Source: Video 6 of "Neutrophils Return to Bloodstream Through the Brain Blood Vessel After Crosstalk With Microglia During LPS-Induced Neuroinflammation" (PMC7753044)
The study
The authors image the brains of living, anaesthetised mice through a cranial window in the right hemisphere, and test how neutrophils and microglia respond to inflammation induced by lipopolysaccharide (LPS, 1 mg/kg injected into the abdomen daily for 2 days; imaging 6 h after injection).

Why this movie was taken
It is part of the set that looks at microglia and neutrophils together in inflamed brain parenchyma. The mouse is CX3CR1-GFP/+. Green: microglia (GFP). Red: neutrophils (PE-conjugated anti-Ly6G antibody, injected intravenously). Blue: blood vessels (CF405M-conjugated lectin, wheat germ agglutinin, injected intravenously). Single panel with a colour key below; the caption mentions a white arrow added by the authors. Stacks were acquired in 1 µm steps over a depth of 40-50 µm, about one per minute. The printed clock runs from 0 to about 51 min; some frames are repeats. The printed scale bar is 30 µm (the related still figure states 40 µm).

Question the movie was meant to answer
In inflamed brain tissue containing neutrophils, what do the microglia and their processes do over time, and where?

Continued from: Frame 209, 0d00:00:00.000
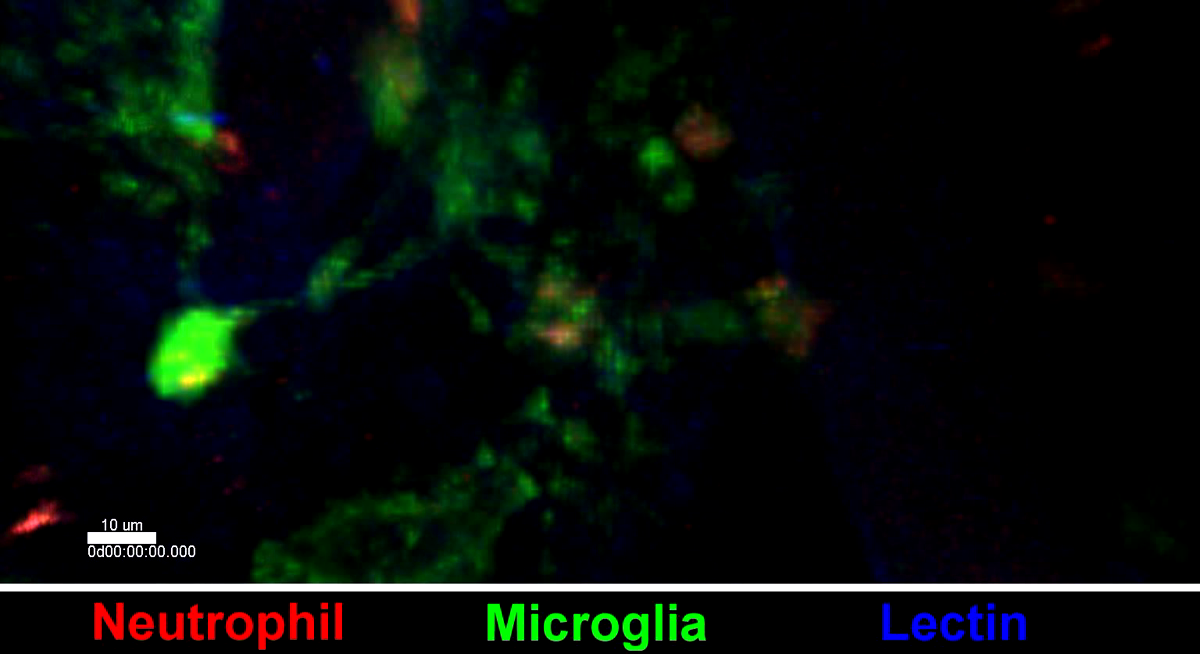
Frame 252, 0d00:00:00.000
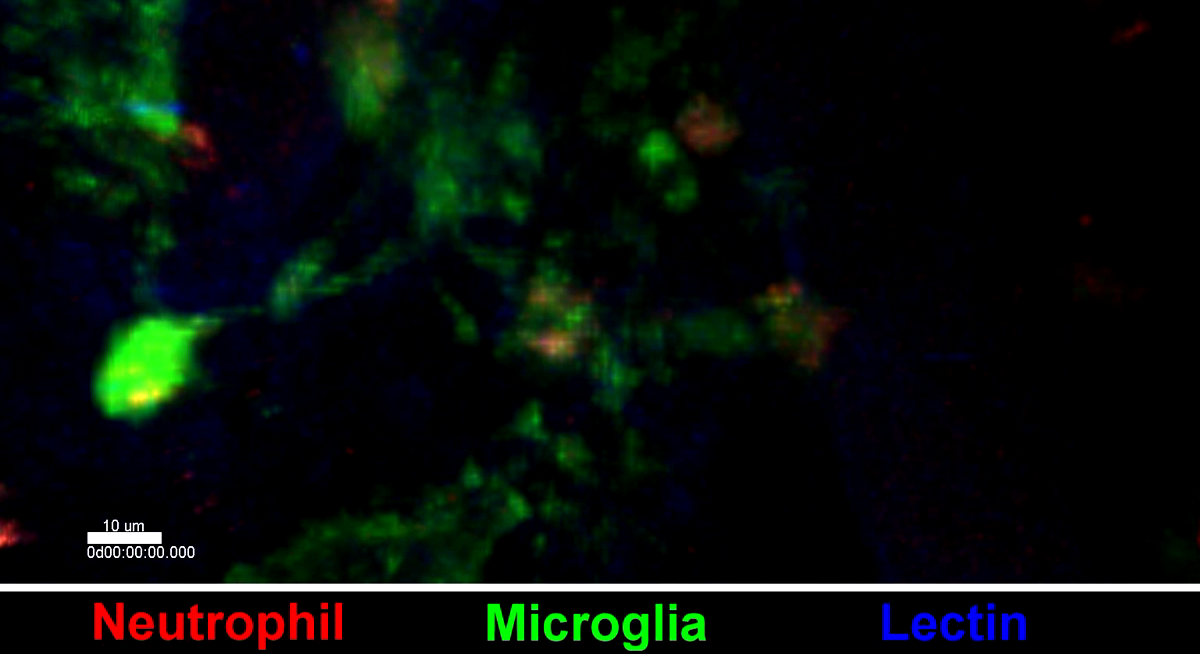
The microglia and neutrophils have still had no time to act: the clock reads zero and the view is being enlarged again, so the outward drift of the compact CX3CR1-GFP-bright cell is not migration, and the elongated Ly6G object below it has simply passed toward the edge of view.

The changing view does hint at how these cells are arranged in depth. As the tissue enlarges, the compact cell shifts outward slightly more than the Ly6G object at the base of the bushy arbor, so the two probably sit at different depths, and the process rising from that soma would then run through the tissue as well as across it. The same object also seems to separate slightly from the arbor's tip, so their apparent contact may be partly overlap in projection.

One correction follows: the gaps I gave between process tips and Ly6G objects are minimum distances, so my five-to-ten-minute estimate for closing one could be too short.

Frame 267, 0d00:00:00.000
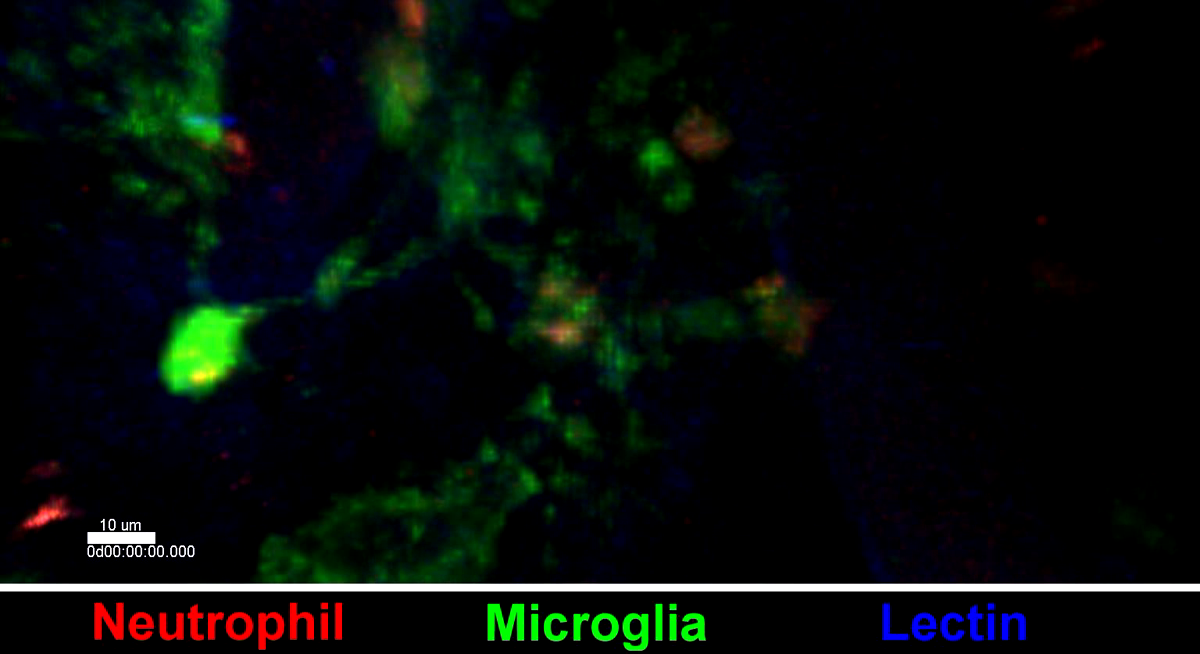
The microglia and neutrophils still have had no time to respond: the clock reads zero and the view enlarges briefly, then pulls back, so the compact CX3CR1-GFP-bright cell is not shrinking or retreating. Its processes and the mixed Ly6G/GFP patches keep their arrangement.

The wider view brings back the elongated Ly6G object, with a fainter, shorter Ly6G streak lying nearly parallel about 6–7 µm away. They could be two neutrophils, or one neutrophil and a fragment, perhaps held in neighbouring small vessels, but lectin shows no wall around either. Neither has obvious microglial GFP against it.

One correction: small Ly6G streaks on the far side of the tissue slope in a similar direction, so my reading of the elongated shape as a crawling or squeezed neutrophil is weaker; stretching along the depth axis could contribute, although the rounded Ly6G object is not obviously stretched.

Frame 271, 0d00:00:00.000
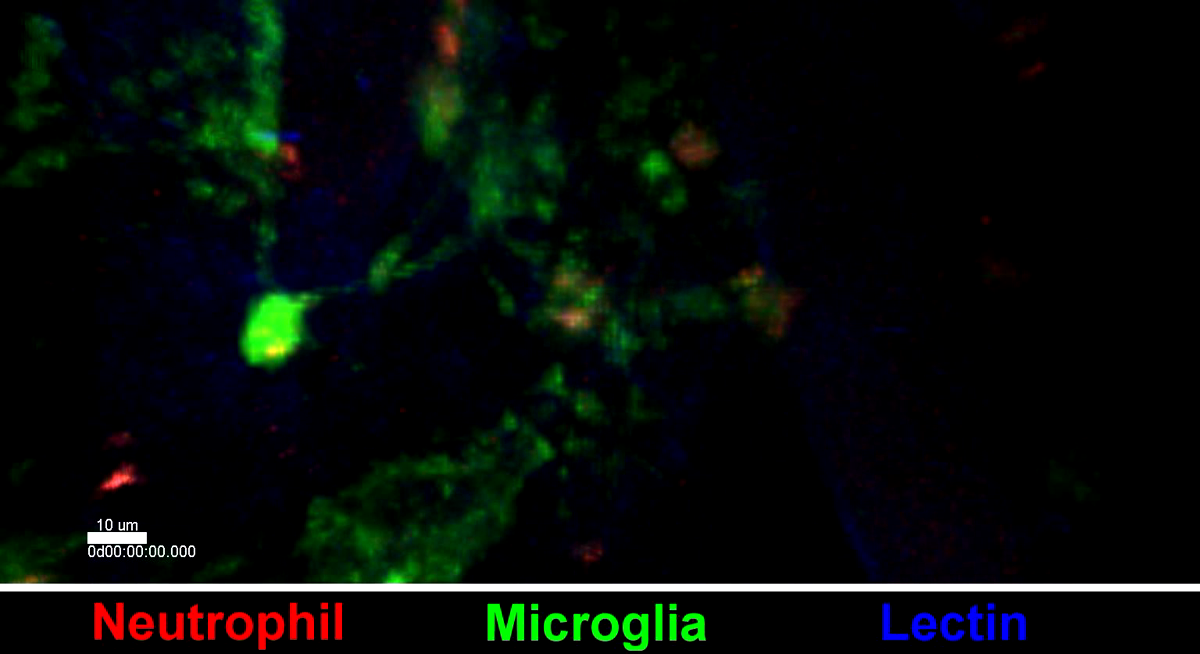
The microglia and neutrophils still have had no time to act: the clock reads zero and the view only pulls back, so the compact CX3CR1-GFP-bright cell is neither shrinking nor migrating inward, and its processes keep their form.

The wider view adds a small, ring-like Ly6G object, about 4 µm across, beyond the edge of the broad microglial mesh. It is too small for a whole neutrophil unless partly sampled, so it may be a fragment. No GFP surrounds it, and the mesh margin lies some 15 µm away in projection. Like the elongated Ly6G object, it suggests that Ly6G-positive material can lie in this tissue without close microglial contact at baseline, a useful comparison for the arrowed patch.

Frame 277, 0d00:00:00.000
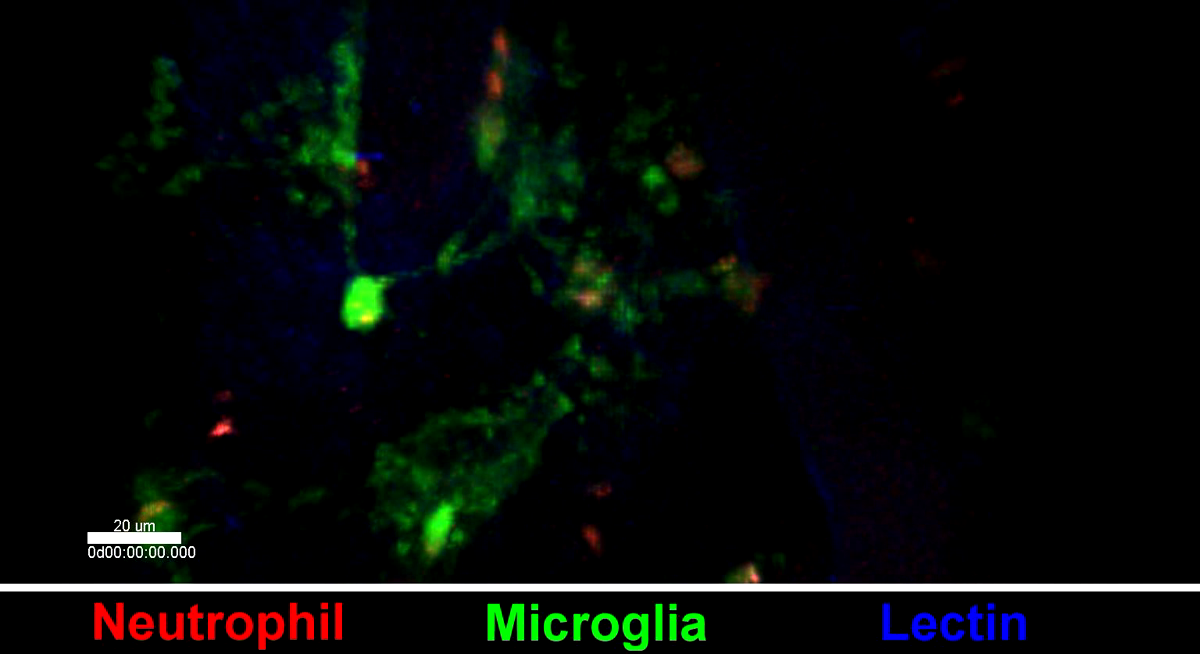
The microglia and neutrophils still have had no time to act: the clock reads zero and the view keeps pulling back, so no cell has shrunk or migrated.

The wider view does reveal a probable cell body for the broad microglial mesh, a CX3CR1-GFP-bright, elongated body about 6 by 11 µm at its lower margin. Ly6G-channel signal overlaps one end of this body, away from its brightest GFP, so simple GFP spill is a poor explanation. Another mixed body, with faint processes beside it, lies below the isolated elongated Ly6G object. Overlap inside or against several cells could mean that uptake is widespread, but autofluorescent lysosomes are also common in microglia.

The small ring-like Ly6G object now has an elongated neighbour, about 3 by 7 µm, roughly 10 µm away and without GFP around it. The pair could be neutrophils in a small vessel, though lectin shows no wall.

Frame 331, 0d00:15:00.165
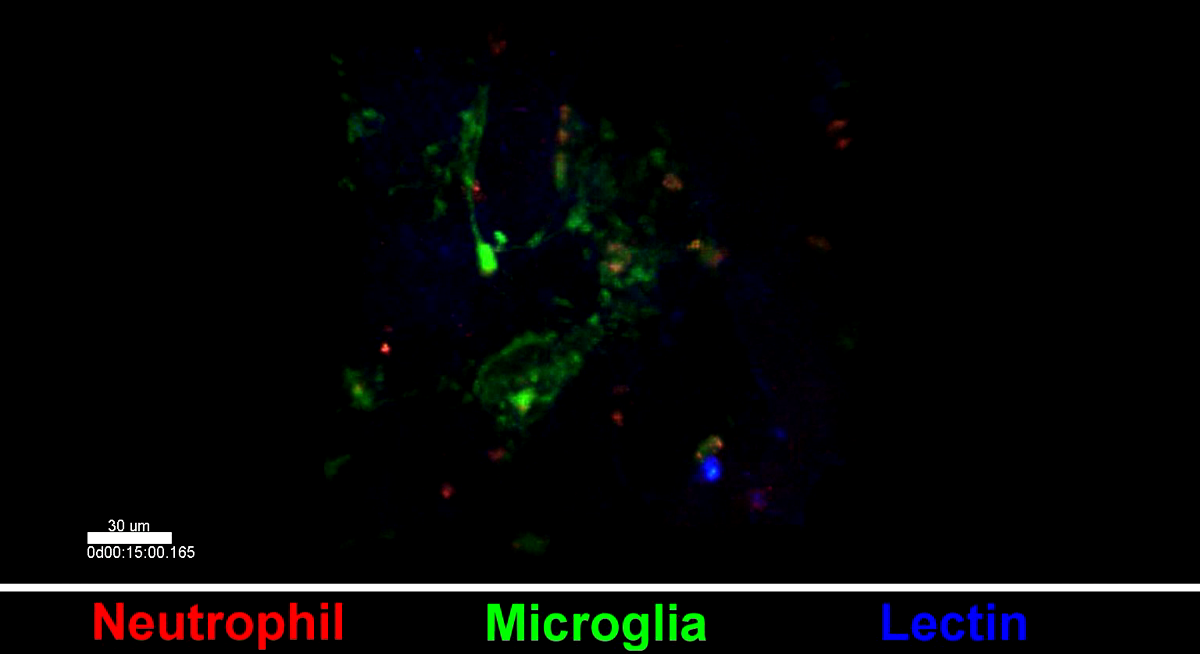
The microglia are now remodelling their processes while their cell bodies stay put. The paired GFP bodies beside the rounded Ly6G object disperse within the first minute without wrapping it. From about 9 to 14 min the compact cell shows a thin, beaded strand from its underside toward the tissue beneath the arrowed patch; it has almost faded by 15 min, like a probing process. By 15 min its soma is drawn out, its process toward the bushy arbor is brighter, and a 4–5 µm bulb, first seen at about 13 min, sits at the root of its forked process. Actin-driven protrusion could do this in minutes, though a bulb entering the sampled depth would look similar.

Around the arrowed patch, GFP rises by about 40% between 10 and 15 min, mainly along one side, while GFP over the whole field stays level. This fits redistribution of processes and local attraction, not completed engulfment. The swollen tip noted at baseline does not close its gap.

Strongly lectin-positive bodies keep changing position, and one near them at 15 min also carries Ly6G. They are probably wheat germ agglutinin-labelled leukocytes. A wider companion recording that appears to be of this site shows such bodies moving along a lectin-outlined vessel branch, so they are probably in or against a vessel. The isolated elongated Ly6G object and most others stay in place, so arrest, debris or autofluorescence fits them better than crawling.

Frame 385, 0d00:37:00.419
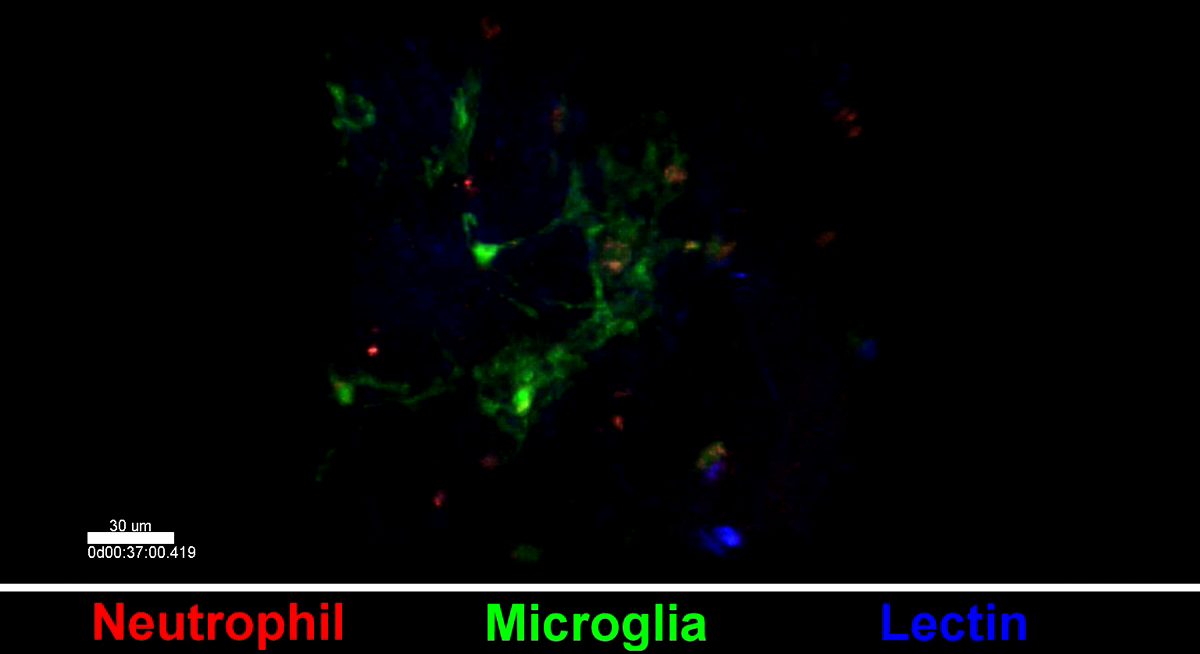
The microglia are concentrating their processes around the arrowed Ly6G patch while their cell bodies hold position. By about 24–26 min curved processes lie on nearly all sides of it in projection, and the GFP around it is about 1.8 times its level at 10 min, with little change in GFP over the whole field. It then levels off, while by 33–37 min the processes form a continuous network reaching the broad mesh. Selective extension and stabilisation, perhaps toward ATP or another local cue, would explain this. The Ly6G signal persists undimmed, so wrapping is supported but engulfment is not shown. After stroke, neutrophils in contact with microglia are also nearly immotile (PMC5854356). GFP overlapping the second, rounded Ly6G object rises by roughly half.

Processes are not only drawn to the patch. A GFP-positive cell at the tissue edge builds a process about 40 µm long toward the broad mesh, continuous by about 35 min, with no Ly6G object at its tip. The compact cell's link to the bushy arbor breaks by about 21 min and shortens to a hooked stub while its forked process remains. The bulb at that root is gone by 22 min.

The elongated mixed object above the patch fades in both Ly6G and GFP channels together, through clearance or a shift out of the sampled depth. Lectin-rich bodies, some with Ly6G, keep rearranging within the same vessel-like corridor, so their lack of GFP contact does not test whether microglia prefer the patch.

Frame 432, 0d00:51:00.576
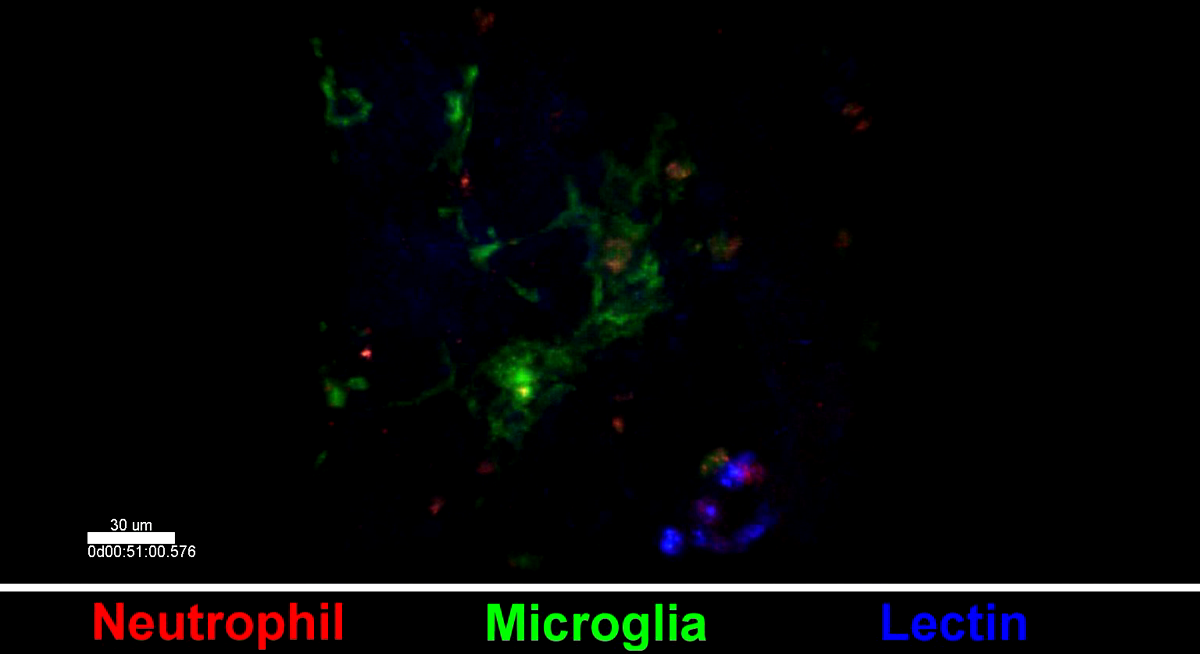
The microglia now hold their process network around the arrowed Ly6G patch while other branches come and go. GFP around the patch stays about one and a half times its level at 10 min, and the patch inside persists at about 8–10 µm. This fits sustained wrapping, probably maintained by a local cue or adhesion; digestion is not evident. The thin strand on the compact cell's side joins the network at about 41–43 min, separates at 44 min and is a club-ended stub by 46 min, so that contact was brief. The edge cell's long process likewise breaks by about 46 min and shortens to a stub by 51 min, leaving a detached strand beside the mesh. The compact cell's soma dims steadily, through retraction or a shift in depth; static objects also spread slightly apart in view, so a depth shift is likely to contribute. GFP overlapping the second Ly6G object persists. A mixed-signal spot in the broad mesh's soma flickers, then brightens from about 49 min, perhaps a phagosome or lysosome.

At about 38–39 min lectin-positive bodies line up in a file some 40 µm long, which has dispersed by 40 min. From about 46 min, bodies with stronger Ly6G as well as lectin appear, ending in an arc. All stay in the same corridor as before, so they are probably leukocytes, including neutrophils, moving in or along a vessel. No processes visibly reach toward them, perhaps because a vessel wall separates them.

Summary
Microglia survey brain tissue by extending and retracting actin-driven processes while their cell bodies stay largely in place. Here they redistributed those processes over 51 min. At time zero, scattered CX3CR1-GFP fragments lay around an arrowed Ly6G patch about 8–10 µm across. Between 10 and 15 min, processes became denser along one side. By about 24–26 min, curved processes lay on nearly all sides of the patch in projection, with about 1.8 times the earlier GFP around it while GFP over the field hardly changed. By 33–37 min they formed a continuous network reaching the broad-mesh microglia, which largely held to 51 min. The patch persisted inside it. Elsewhere branches came and went: the compact cell lost its link to the bushy arbor by about 21 min, a strand from its side touched the network at 41–43 min and then parted, and a cell at the tissue edge built a 40 µm process toward the mesh and lost it again. The compact soma dimmed, through remodelling or a shift in depth. Most Ly6G objects stayed still, though one elongated object faded in both channels. Lectin-rich bodies, some with Ly6G from about 15 min and more strongly from 46 min, rearranged quickly within a vessel-like corridor, probably as leukocytes in or along a vessel. ATP or another local cue could guide the processes, but neither was measured.

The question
Microglia concentrate and keep their processes around one stationary Ly6G-positive patch, while thinning or withdrawing branches elsewhere. The baseline frames and those at 15, 26, 33–37 and 51 min show this; the opening views at time zero, including the one with GFP hidden, only define the starting arrangement. The movie answers the question partly. Where the processes go is fairly clear, and sustained wrapping is supported. Engulfment is not shown, because the patch neither shrinks nor visibly enters a microglial soma. The patch could be a whole neutrophil, fragments or autofluorescent debris: it carries lectin-channel signal too, and microglial autofluorescence can mimic engulfed label (PMC10624656). Its position outside a vessel is unproven. Two companion LPS recordings, apparently of this same site and probably made earlier, also show the patch in place for 40 min with GFP around it, so the first contact was probably missed. In the wider one, the PBS field has far fewer stationary mixed spots than the LPS field but is not free of them. This movie itself has no untreated comparison, so it cannot attribute the behaviour to LPS.

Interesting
First, the processes accumulate around one patch, whereas several other stationary Ly6G objects remain without GFP contact; a second, rounded object gains only a little. The patch may be a dying or extravasated neutrophil. I am moderately sure of the difference, but not of its cause. A death marker, a clear vessel label and P2Y12 blockade would test it.

Second, the wrapping network becomes continuous with the broad mesh, so that microglial cell may have shifted its territory toward the patch while the compact cell withdrew. Confidence is moderate to low, since all the cells share one label. Sparse multicolour labelling would show who owns each process.

Third, a beaded GFP-positive strand near the tissue edge ends as a closed loop about 12 µm across, with no Ly6G inside. It might encircle a capillary or an unlabelled target. I am fairly sure of the loop in projection, but not that it is closed in depth. Plasma dextran and three-dimensional reconstruction would test this.

